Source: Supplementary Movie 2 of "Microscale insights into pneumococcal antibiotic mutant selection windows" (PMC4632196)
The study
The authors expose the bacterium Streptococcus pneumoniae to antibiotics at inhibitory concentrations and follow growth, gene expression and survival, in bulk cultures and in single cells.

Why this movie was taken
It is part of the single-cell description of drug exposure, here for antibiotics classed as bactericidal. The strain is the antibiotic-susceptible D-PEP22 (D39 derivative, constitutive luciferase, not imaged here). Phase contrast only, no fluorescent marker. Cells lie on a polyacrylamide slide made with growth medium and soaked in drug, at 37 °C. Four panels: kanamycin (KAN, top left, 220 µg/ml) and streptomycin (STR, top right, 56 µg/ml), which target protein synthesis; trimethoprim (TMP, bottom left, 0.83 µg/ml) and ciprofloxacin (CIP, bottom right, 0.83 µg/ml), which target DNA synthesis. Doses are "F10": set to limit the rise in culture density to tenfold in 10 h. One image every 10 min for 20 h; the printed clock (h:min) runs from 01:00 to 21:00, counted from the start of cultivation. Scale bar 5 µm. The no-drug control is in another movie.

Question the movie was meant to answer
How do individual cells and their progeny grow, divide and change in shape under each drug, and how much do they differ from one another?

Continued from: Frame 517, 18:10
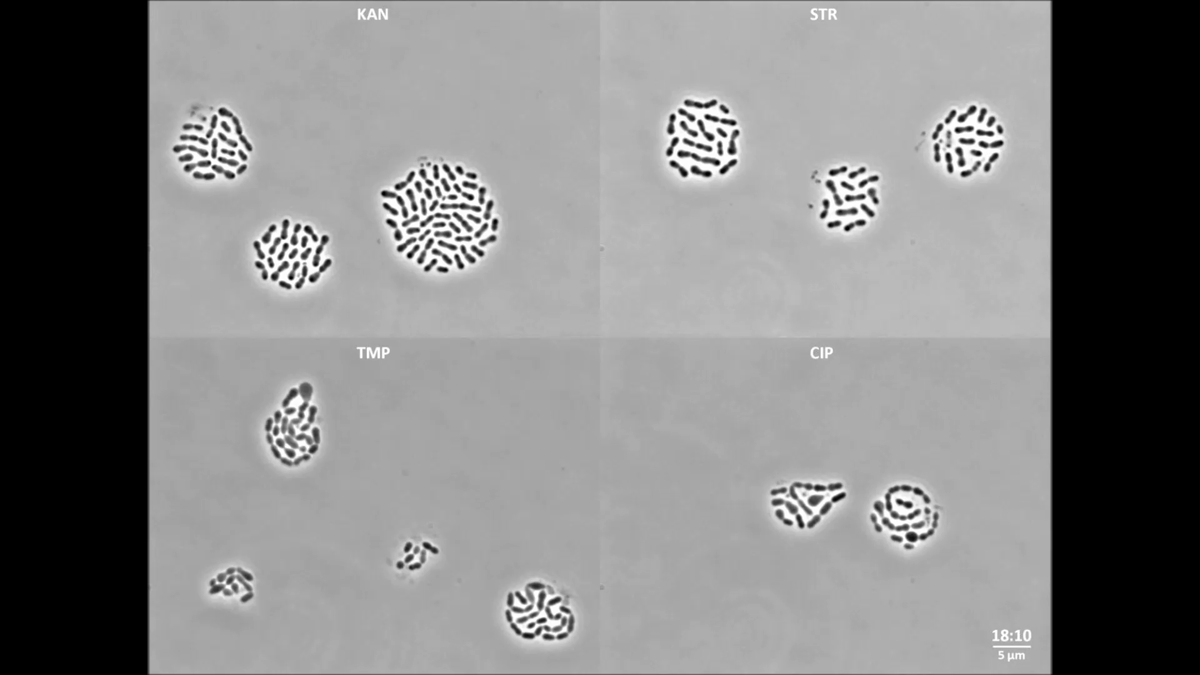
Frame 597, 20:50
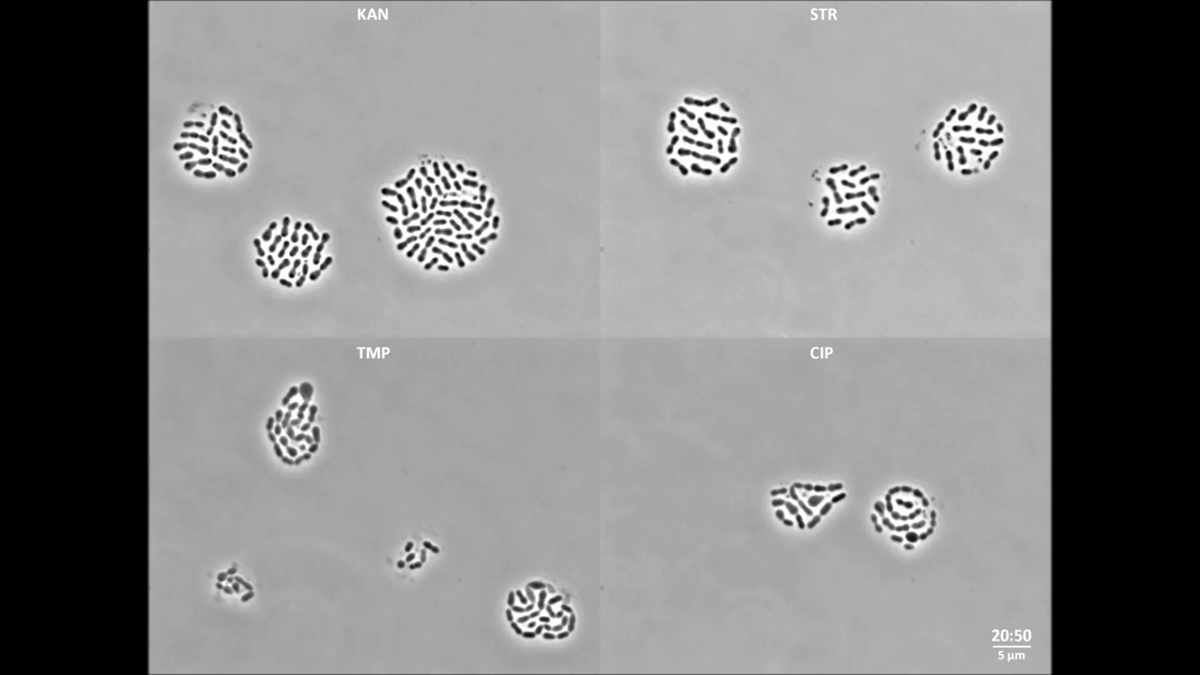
Lysis continues in scattered cells late in treatment, while most survivors stay arrested. The clearest loss is in the smallest trimethoprim group, the remnant of the former ring. One upper cell pales at 19:50, the newly enlarged stout cell is gone ten minutes later, and by 20:20 a further cell shrinks, leaving a smaller cluster. The enlargement there was therefore not recovery but came before rupture, like the stout cells lost earlier in the middle group. Thymidylate shortage may have damaged the whole lineage, but local autolysin release could also cluster these deaths.

Under kanamycin, a constricted pair inside the largest patch fades between about 20:10 and 20:40, leaving a fragment-lined gap among dense cells. Under streptomycin, a cell at the lower edge of the rightmost patch breaks up between 18:20 and 19:00, leaving small dark and pale bodies. An inner cell of the uppermost trimethoprim group is also lost by about 19:00.

The ciprofloxacin spiral's outer arc shifts slightly around its gap without clear division or new rupture. The swollen trimethoprim cell and the swollen and stout ciprofloxacin cells remain unruptured to the end of this interval; whether intact cells could regrow is untested here.

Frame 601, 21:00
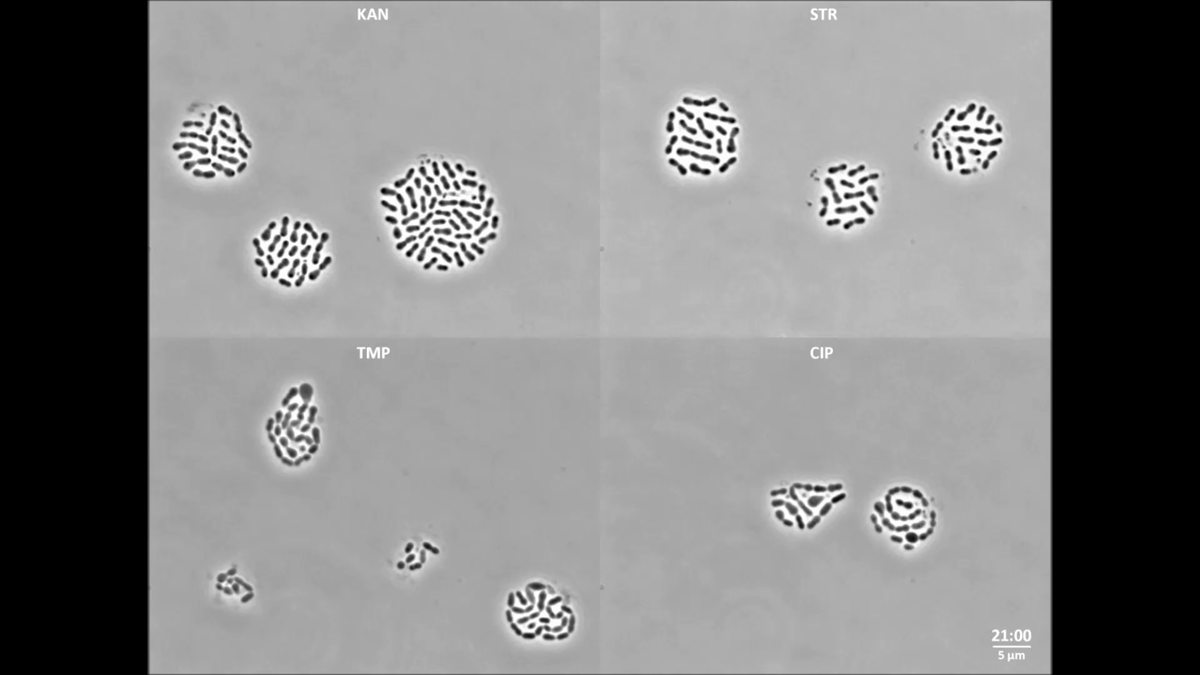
The cells stay arrested to the end, with no visible growth, division or lysis under any drug in these ten minutes. The gaps in the kanamycin and streptomycin patches, the reduced trimethoprim cluster and the ciprofloxacin spiral all keep their remaining cells, so the late ruptures are not spreading at once to neighbours. The small bodies at the lower edge of the rightmost streptomycin patch persist, marking the lost cell there.

The aminoglycoside-treated survivors end broader than they were while dividing, by roughly a third under kanamycin and a fifth under streptomycin, and many are club-shaped, with one wide pole. Uneven growth of the two daughters or local wall weakening could explain this, so prolonged ribosome inhibition probably does not slow everything in perfect balance: wall and mass growth outlast division.

The swollen trimethoprim and ciprofloxacin cells end unruptured. Cells sharing one dose thus finish arrested, misshapen or lysed; which intact ones could regrow would need drug removal to test.

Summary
*S. pneumoniae* grows by coupling protein supply, chromosome replication and midcell wall synthesis, so limiting one supply can slow division or uncouple it from growth. At 01:00 all groups held two to four intact cells, and they kept growing and dividing for hours, though already more slowly than untreated cells, which double about every 33 min in the paper's control. By 04:50 the aminoglycoside groups were compact patches of constricted cells, whereas trimethoprim and ciprofloxacin lineages had diverged into microcolonies, small stalled groups or a spiral chain. Net growth then slowed to a few percent per half hour by 07:00–07:40, with slow expansion under kanamycin and in some trimethoprim groups until about 10:00. Lysis began under kanamycin and trimethoprim between 04:30 and 04:50, in the ciprofloxacin spiral at 07:30 and under streptomycin at about 08:40. It recurred under trimethoprim at 08:30, 10:00 and 12:30–13:00. After a quiet spell from about 13:30, scattered losses resumed from about 16:00 until 20:40. Most aminoglycoside-treated cells ended arrested and unruptured. Intact cells cannot be called alive, because phase contrast shows envelopes and not viability.

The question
The movie answers partly. Kanamycin and streptomycin allowed several divisions with similar lineages, but from about 04:50 growth outlasted division: the number of separate bodies stalled while they lengthened, broadened and often became club-shaped (06:50, 10:10, 21:00). Under trimethoprim, starting groups of similar size ended anywhere from a few cells and debris to well over twenty, and one cell swelled to about 2.2 by 1.7 µm (07:40, 15:20, 21:00). Under ciprofloxacin, one lineage coiled on while its two merged neighbours arrested early around an undivided, swollen cell (04:50, 07:40). Variation was therefore widest with the DNA-targeting drugs. Only three or four groups per drug and 10 min sampling prevent reliable rates or rankings. Survival would need drug removal.

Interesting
Neighbouring cells often lyse close together: the ciprofloxacin spiral at 07:30, the upper edge of the largest kanamycin patch, and the smallest trimethoprim group from 19:50 to 20:20. Yet sisters can also die hours apart, as in the arrested ciprofloxacin group (08:20 and 12:00) and a streptomycin chain (12:30 and after 16:00). Sisters may share damage, or one rupture may release autolysins. In other work, aminoglycosides, fluoroquinolones and trimethoprim induce competence (PMC4739728, PMC6289044), whose lysins attack non-competent siblings (PMC9910801). The clustering is fairly clear, its cause a guess. Test *lytA*, *cbpD* and competence mutants with a competence reporter and lineage tracking.

The largest swollen cells under trimethoprim and ciprofloxacin stayed unruptured for over twelve hours, whereas smaller stout trimethoprim cells burst at about 10:00, 13:00 and 20:00. Wall growth may continue without division, then stop before failure in some cells only. The contrast is clear but involves few cells. Test with fluorescent D-amino acids, DNA and FtsZ labels, membrane-integrity dye and washout.

Kanamycin and streptomycin cells became club-shaped, many kanamycin cells by 10:10. Daughters may grow unequally when translation is limited. I am fairly sure of the shape, not the mechanism. Measure pole width over time with wall-synthesis and septal markers, comparing a non-misreading ribosome inhibitor.

